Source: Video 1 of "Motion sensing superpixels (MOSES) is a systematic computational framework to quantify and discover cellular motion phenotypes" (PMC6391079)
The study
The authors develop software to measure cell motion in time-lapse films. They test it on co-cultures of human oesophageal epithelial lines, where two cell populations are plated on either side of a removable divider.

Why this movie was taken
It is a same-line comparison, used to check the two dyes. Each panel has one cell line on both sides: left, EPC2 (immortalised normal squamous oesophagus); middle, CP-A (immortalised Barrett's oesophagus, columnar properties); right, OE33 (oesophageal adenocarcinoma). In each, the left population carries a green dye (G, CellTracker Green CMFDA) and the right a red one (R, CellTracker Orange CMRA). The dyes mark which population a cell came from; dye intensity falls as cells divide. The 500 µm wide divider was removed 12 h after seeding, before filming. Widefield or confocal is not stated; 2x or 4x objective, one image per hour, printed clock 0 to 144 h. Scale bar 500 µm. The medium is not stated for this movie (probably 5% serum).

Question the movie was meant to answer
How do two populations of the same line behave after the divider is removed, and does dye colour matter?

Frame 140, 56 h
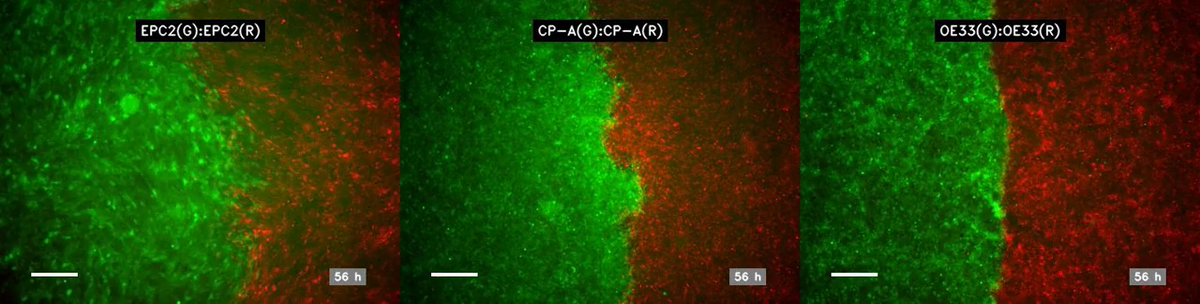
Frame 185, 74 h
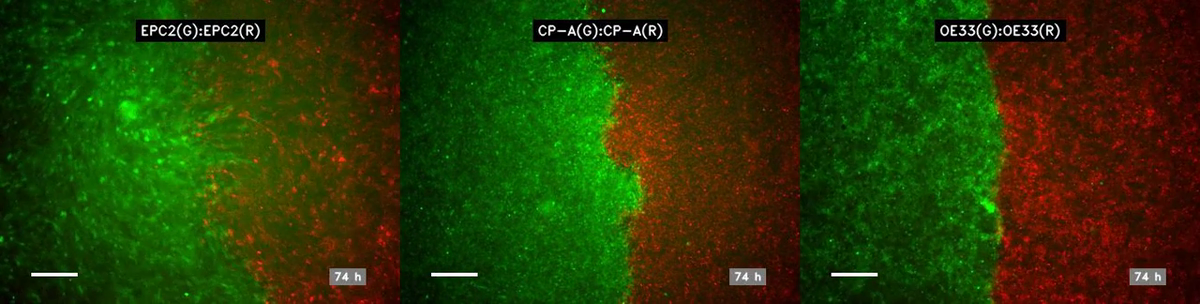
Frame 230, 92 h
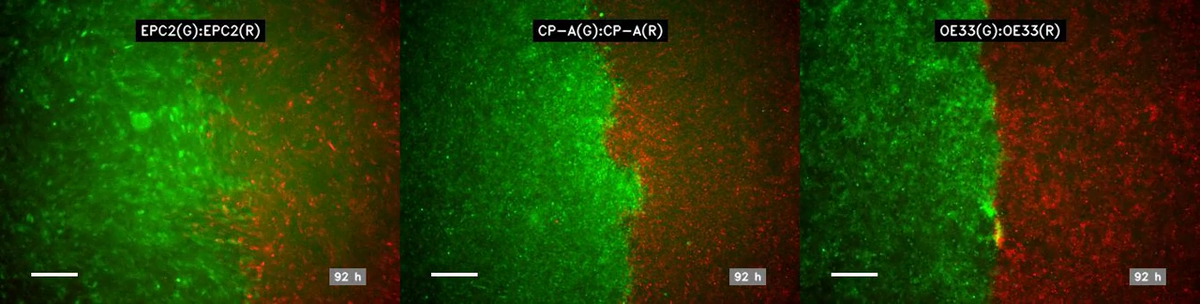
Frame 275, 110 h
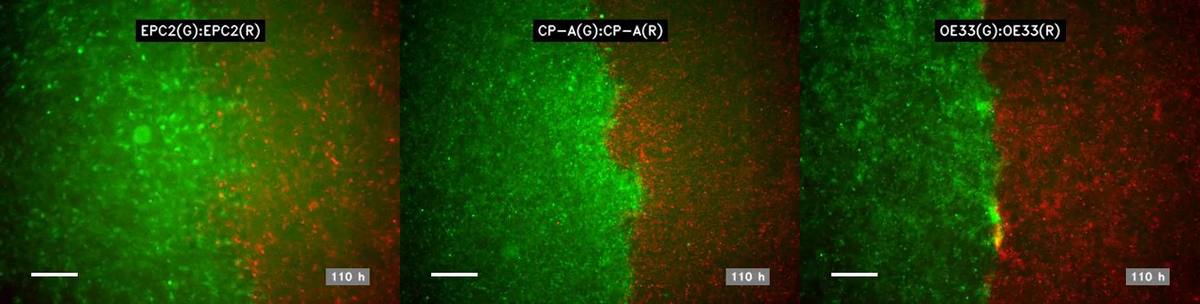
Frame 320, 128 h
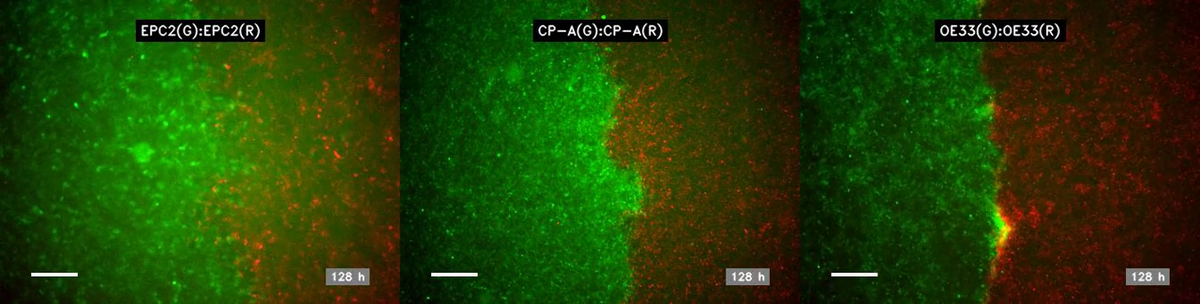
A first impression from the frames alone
A static cancer-line border grows a mixed-dye ridge and wedge, with a second focus about 1.2 mm away. Seen: bright CMFDA cells condense beside a small dark pocket from about 53 h. A mixed-dye strip brightens by 86-92 h, bends into a wedge by about 122 h, and lengthens by 144 h. A compact second focus strengthens from about 110 h. While both sheets dim, these sites brighten, and CMRA signal fans outward from the wedge tip late on. Inference: the seam may be a weak line where crowded sheets buckle and stack, with the early dark pocket as a nucleating defect. The fan of CMRA signal could equally mean a contractile focus drawing neighbours in. Compacted dying cells remain possible. The notes report no such ridge in a second OE33 field, so this is probably defect-triggered rather than a fixed property of the line.

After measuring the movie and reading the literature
Cancer-cell seam becomes a late gathering point
In one of two filmed dishes of oesophageal cancer cells, part of the seam between two sheets of the same line grew a bright ridge, and from about 108 hours cells on both sides moved into it.

What cannot be settled comes first. The movie has no height, myosin, death or force readout, so the cause of the ridge is untested. Of two bright foci on this seam, only one draws cells in; at the other, 3 of 4 nearby windows moved away. Of two filmed wells of this line, only one shows a ridge.

What is seen is solid. Two sheets of OE33 cancer cells meet by about 12 h and the border then hardly moves. A green clump gathers beside a dim pocket at 50-54 h. A strip bright in both dyes grows from 77 µm long at 80 h to 832 µm at 144 h. A second site about 1.4 mm away brightens after about 115 h. Against each dye's own sheet the lower peak rises from about 2 to 5-6, so multiplicative display gain does not explain it. Yellow is not proof of mixing: bright rims touching, plus blur, give much of it.

The added finding is movement. Between 120 and 144 h, 8 of 8 windows starting 355-600 µm from the lower focus moved 99-166 µm toward it, on both sides; 0 of 16 at four control heights moved that far. In the other OE33 well, 0 of 36 did, while the same test at that scale recovered 7 of 8 here. The main inflow starts near the ridge at 108-120 h and reaches 600 µm later. A weaker red-side movement came at 84-96 h. The red fan is therefore tissue arriving, not leaving.

Is it pulled or pushed? Tissue beyond about 840 µm mostly does not move in, which favours a pull. But tissue within 600 µm is not stretched, the inflow slows near the ridge, and flank thinning is only slightly greater than in the ridge-free well. I put contraction at about 50%, buckling 22%, peeling 17%, dead cells 8%, artefact 3%. Contraction may follow an earlier pile-up.

The paper shows the final frame in a ranking figure, and I found no comment on it; its pooled plots do not resolve it. The nearest known case I opened is RAS-transformed MCF10A islands that thicken and then contract by a myosin-dependent process. What remains new is a delayed, local gathering point on a healed seam, once. Cutting beside the ridge, or blocking myosin at about 105 h, would decide.

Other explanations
1) Crowded sheets buckle or stack at a weak seam (about 22%). For: on the seam; the only inflow-free growth (80-108 h ridge, and the upper focus) fits; flow slows and material piles up within 350 µm; OE33 has the highest densities in the counts. Against: outer tissue does not press in (2 of 8 windows); no inflow at control heights. 2) Sheet detaches and recoils to an attached ridge (about 17%). For: dim pocket, darkening lower-left flank, outward-spreading onset. Against: flank texture remains trackable, no clearly bare patch. 3) Compacted dying cells or debris (about 8%). For: bright and blurred; could be the first clump, or the upper focus. Against: does not explain two-sided inflow. 4) Scaling, focus, bleed-through or drift (about 3%). Against: own-sheet ratios and opposite motions on the two sides.

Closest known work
PMC8514103 (opened), nearest: RAS-induced MCF10A islands on soft gel become two-layered, then contract abruptly into a 3D aggregate by active dewetting; ROCK or myosin inhibition prevents it. Same: thickening, then inward contraction. Differs: whole confined island with free edge and induced oncogene; here one local focus on a seam in a large sheet, with height and contraction unproven. PMC11378474 (opened): review of colliding flows, overcrowding, extrusion and dewetting; mechanism only. PMC9276766 (opened): same-type sheet collisions; searched passages had no ridge or pile-up. PMC10690596 (abstract only): fluid-filled domes. PMC6391079 (source, opened): end-point picture. Left as new: location on a healed seam, the delay of about 55 h from clump to inflow, and recruitment of both sheets.

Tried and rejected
Outward red fan: rejected. Display scaling alone: rejected by own-sheet ratios. Inflow at the upper focus: tested, not found. My earlier claims that the inner flank is stretched, that thinning is diagnostic and that nothing moved in before 108 h: withdrawn or narrowed. Pocket threshold: failed. Dye-overlap width: noisy. Dual-dye area: not specific, EPC2 scores larger. First patch-tracking set had overlapping windows; replaced by a check. Literature searches for seam ridges or OE33 mounds found no match.

